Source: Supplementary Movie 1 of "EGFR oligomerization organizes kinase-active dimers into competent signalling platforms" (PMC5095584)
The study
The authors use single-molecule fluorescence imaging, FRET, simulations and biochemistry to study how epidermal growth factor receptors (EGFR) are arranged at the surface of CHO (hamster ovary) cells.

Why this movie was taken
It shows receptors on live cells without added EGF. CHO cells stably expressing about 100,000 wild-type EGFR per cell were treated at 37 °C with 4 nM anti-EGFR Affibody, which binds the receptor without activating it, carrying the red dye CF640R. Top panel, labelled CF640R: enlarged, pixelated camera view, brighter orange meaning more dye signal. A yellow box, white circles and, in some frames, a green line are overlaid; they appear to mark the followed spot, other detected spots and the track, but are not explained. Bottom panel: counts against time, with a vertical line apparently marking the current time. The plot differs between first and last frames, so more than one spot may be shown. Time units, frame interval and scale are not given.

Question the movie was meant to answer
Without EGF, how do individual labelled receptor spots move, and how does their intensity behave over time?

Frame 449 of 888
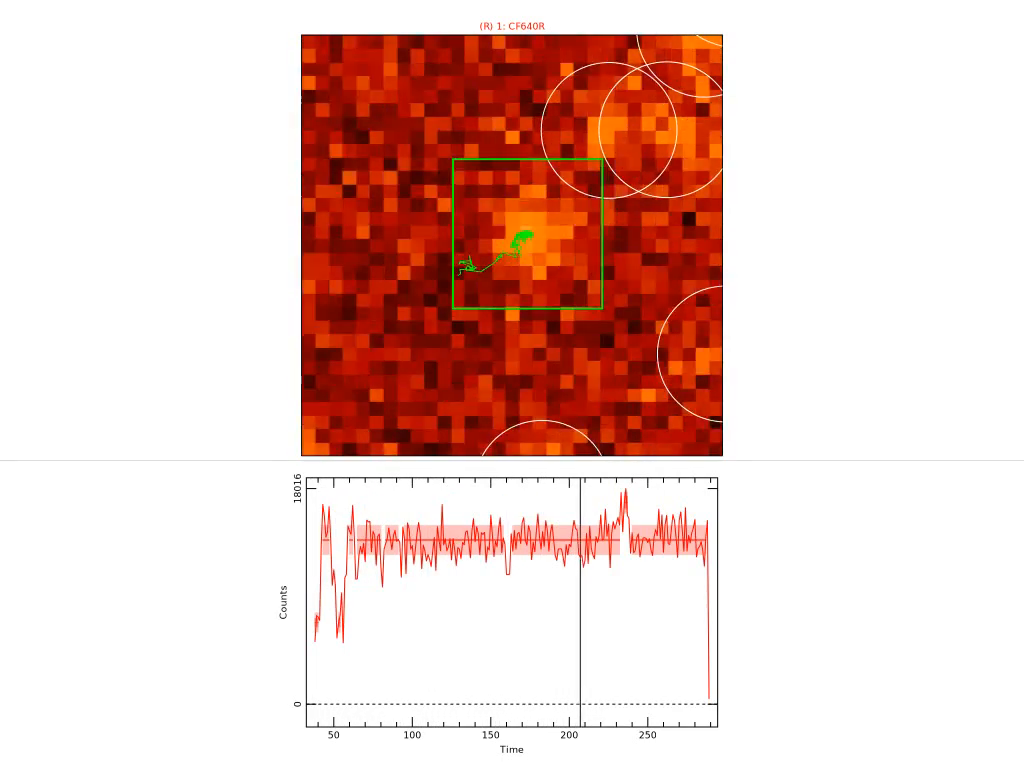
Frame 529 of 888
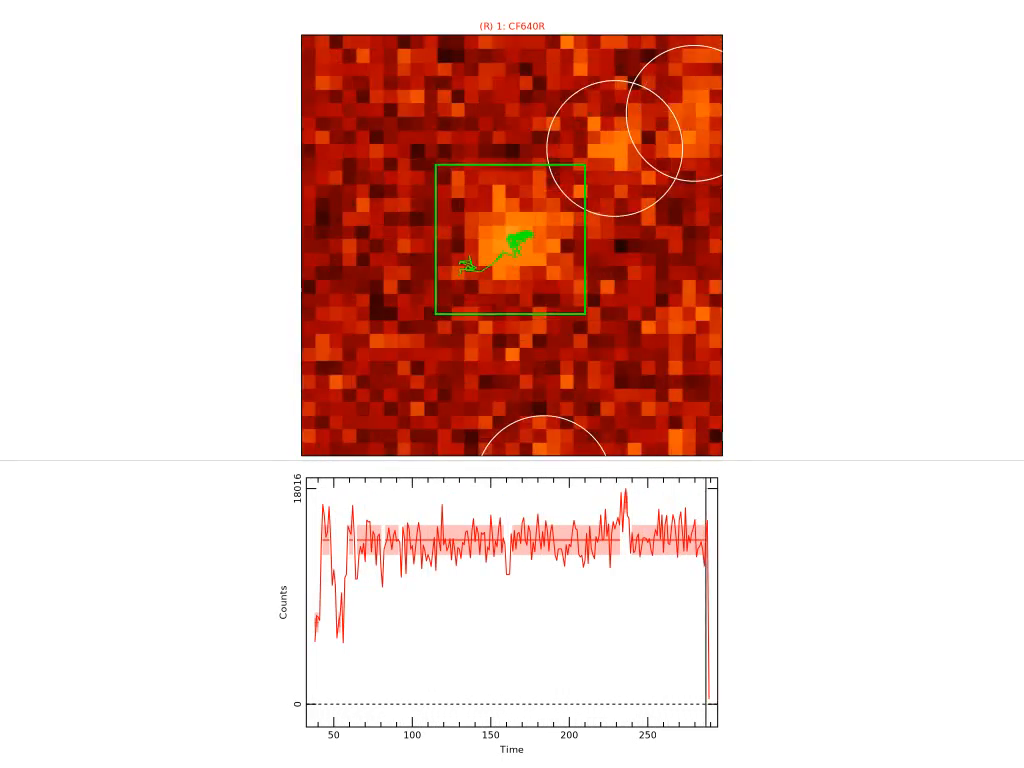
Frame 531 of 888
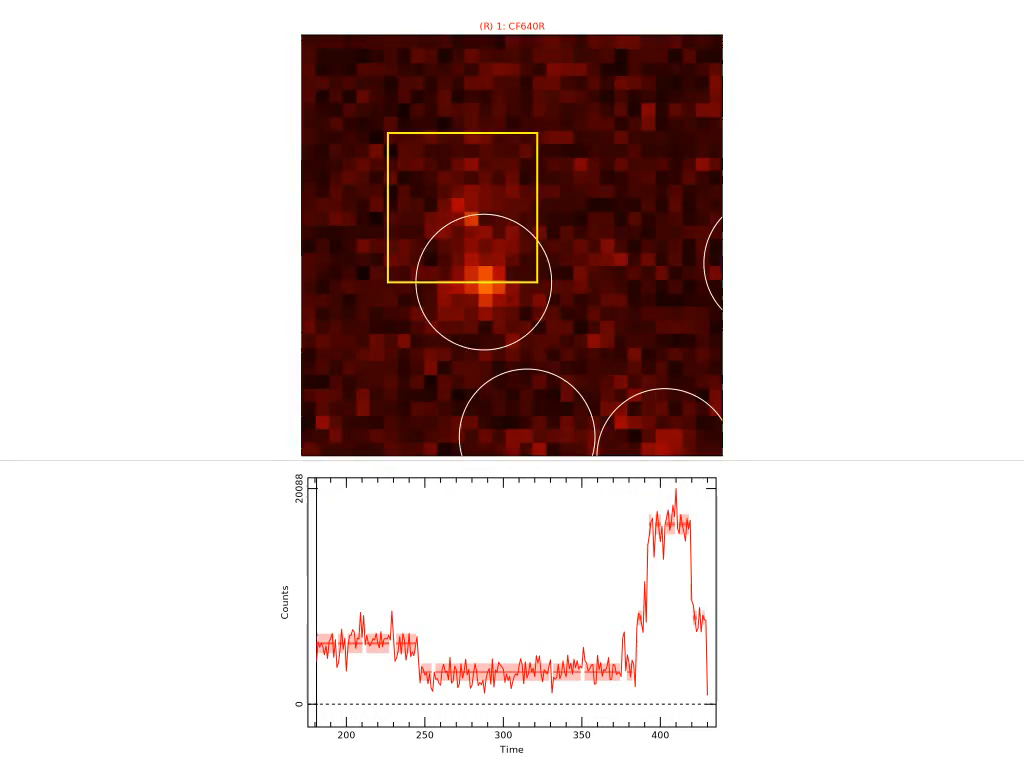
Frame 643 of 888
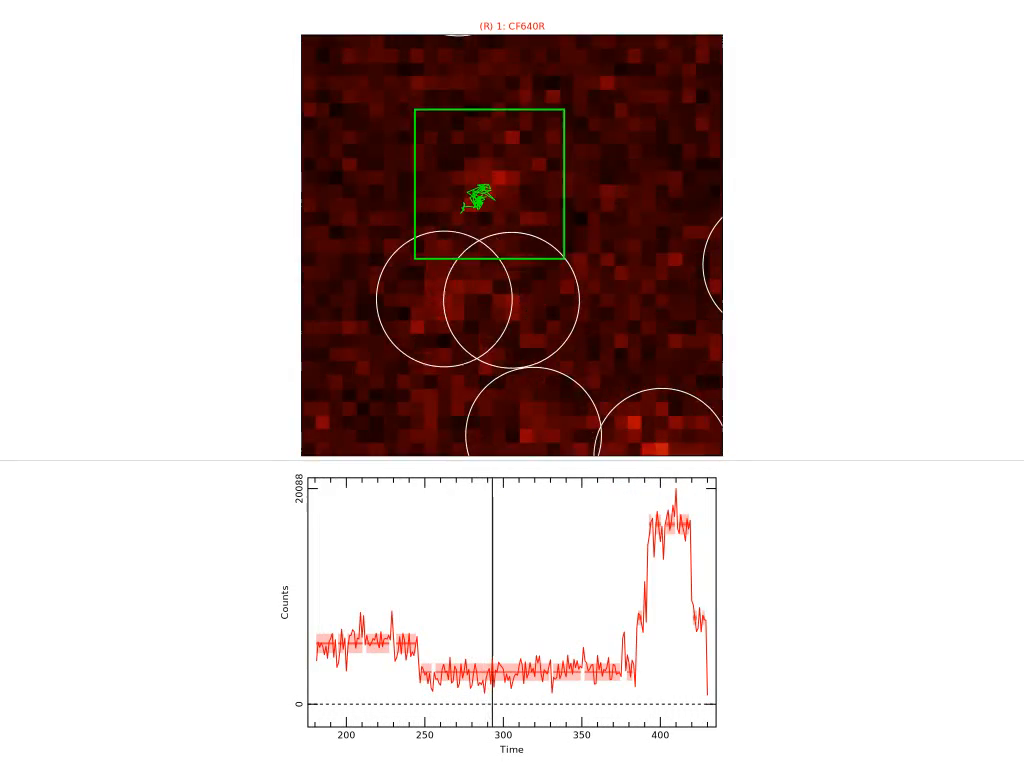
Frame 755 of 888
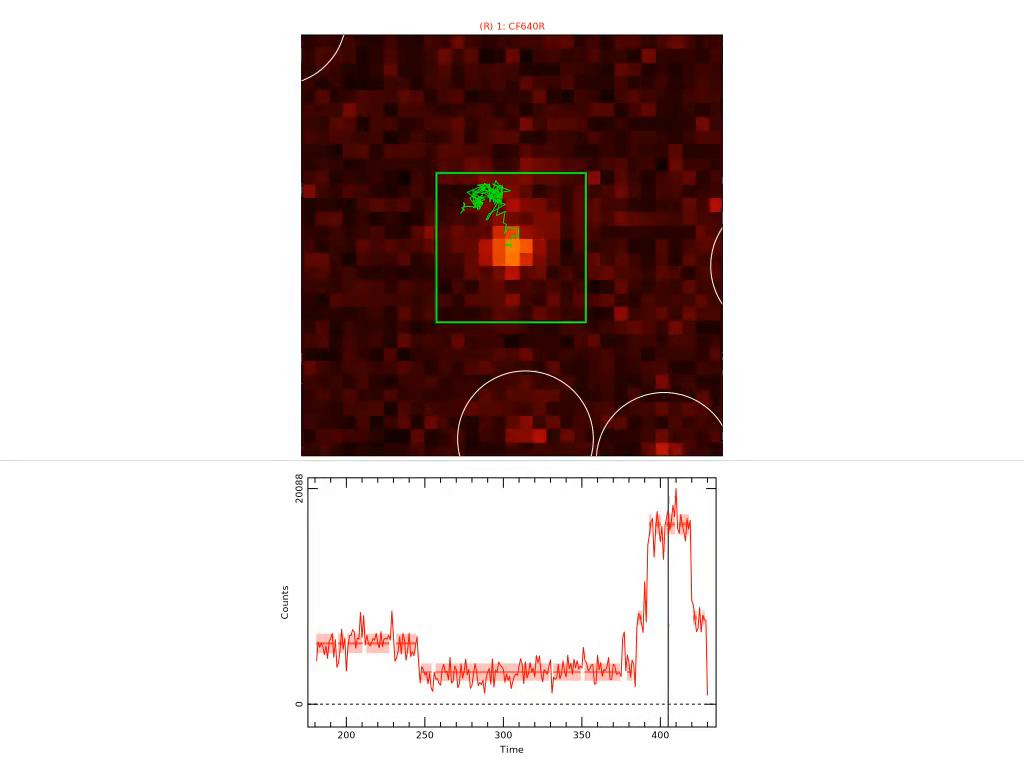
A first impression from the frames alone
Labelled EGFR repeatedly appears at one small site beside the resident receptor. A bright spot sits here at frames 531 to 557 and fades near time 211 to 213. Faint spots are detected here at frames 633 to 684. A bright spot appears again by frames 735 to 760. Judged against the stationary lower neighbours, the first bright spot, the spot at 684 and the last bright spot lie within about three camera pixels of one another, in a field that is otherwise sparse. Repeated occupancy would suit a membrane trap, pre-formed pit or small domain that captures resting receptors one after another. One receptor with long dark intervals, or repeated Affibody binding to one receptor, could look the same. The hot-spot reading is inference.

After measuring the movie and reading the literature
Bright receptor clusters share a patch, not one site
Beside one followed EGF receptor spot in one recording, a bright multi-dye spot lights up twice at nearly the same point, but the faint spots between and the final brightest spot lie about three pixels away, so a trap is not shown; the tracking software also jumps from the receptor to that last spot.

Missing first: no pit or domain marker, probe washout, receptor-free cell or whole-cell map exists here, so a membrane trap cannot be tested. What can be tested is whether the spots share one place.

The question is whether resting, Affibody-labelled EGFR keeps appearing at one small site. The spots are real, well above empty-position noise, in a crop whose isolated neighbour hardly moves. But only 2 of 3 bright phases share a point, in one field. The first sits at (13.2,17.5) for frames 531-553, then slides about three pixels and fades. For some 90 frames the faint light is mostly at (10.4,19.5), over three pixels away, with the original point nearly dark. At frame 665 a bright spot appears 0.75 pixel from the first point, wanders up to about 1.8 pixels from it, comes back to 0.4 pixel and fades. The last and brightest spot is anchored 3.0 pixels from the first.

That last event exposes an error: the box jumps from the followed receptor to the new spot while the receptor stays lit four pixels above it, in 3 of 3 time windows. The late plateau in this one trace therefore does not count dyes on the followed receptor. The caption reads multi-step traces as oligomers; the earlier downward steps are unaffected, and other traces were not tested for swaps.

Whether the grouping exceeds chance depends on the null. Over the whole field it does at three pixels (p=0.0065) and marginally at 1.7 (p=0.06). Weighted by the dim patch, a pair within 1.7 pixels is ordinary (p=0.19-0.23), three phases within 3.3 pixels is borderline (p=0.04-0.06), and the best moment of agreement is uncommon (p about 0.02). Movie 2 gives 0 of 30 tight revisits, which speaks mildly against chance. All tests are post hoc.

The brightness suggests several dyes per bright phase (inference), which disfavours one blinking dye or one rebinding. One assembly leaving and returning is plausible: the faint spot weakens as the second bright spot appears, though a residue stays. I favour a few assemblies moving within one small patch (about 50%, inference); a trap gets about 20%.

The paper does not map sites in the text or figures examined. Confinement and pit-associated aggregation of EGFR without ligand are already published. What remains is one field with two visits to one point.

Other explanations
(1) Point-like trap or pit capturing clusters in turn, about 20%. For: two bright phases within 0.4-0.75 px at onset/best, over 100 frames apart; whole-field null disfavours chance. Against: 2 visits only, wander up to about 1.8 px, third spot 3 px off, p=0.19-0.23 within the patch.
(2) One assembly or vesicle leaving and returning, or moving in depth in TIRF, about 20%. For: first spot slides to the faint position; the faint spot weakens (38 to 13) in the sampled step when the second bright spot appears. Against: residual 10-19 stays to about frame 711; brightness must rise 2-3 fold in one sampled step; no clear width change. Depth was not measurable.
(3) One dye with dark intervals, or rebinding to one receptor, about 5%. Against: amplitudes several times the dim level, and wander. Labelling ratio not checked.
(4) Probe stuck to glass or dye aggregate for the set, about 5%. For: the third spot is immobile; the same group saw Affibody-CF640R stick to glass at threefold higher concentration (PMC10951324). Against: the first two move.
(5) Drift, display or splice artefact: not supported for the spots. The final jump in the trace is a tracking artefact (shown, 1 of 1).

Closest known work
Nearest: PMC4648588 (opened). Same: EGFR switches between free, confined and immobile states, and immobile receptor aggregates in clathrin-coated pits without needing ligand. Differs: low aggregation in unstimulated cells, SNAP label, MCF-7 cells; no successive visits by resting clusters to one site in the passages read. Left as new: at most one field with two visits to one point.
PMC10170156 (opened). Same: resting EGFR confined by 200-400 nm tetraspanin nanodomains. Differs: population tracking.
PMC9320997 (opened). Same: heat maps of overlapping confinement zones, the test needed here; it cites receptor-G protein hot spots (Sungkaworn 2017, not opened). Differs: other receptors.
PMC10951324 (opened). Same group and probe, ligand-free EGFR oligomers, glass-sticking caution. Differs: no site revisits in the passages read.

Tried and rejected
Matching camera noise between clips to extend the record: nothing usable. Faint circles at 633-661 as the same site: rejected, about 3.3 px off. The final bright phase as the followed receptor brightening: rejected by the two-spot fit. The dip at 539-541 as a separate visit: rejected, two samples only. My first pooled control (2 of 33 pairs) included a likely double-detected edge spot and mixed movies; replaced by per-clip counts. Literature searches gave no closer open-access match.

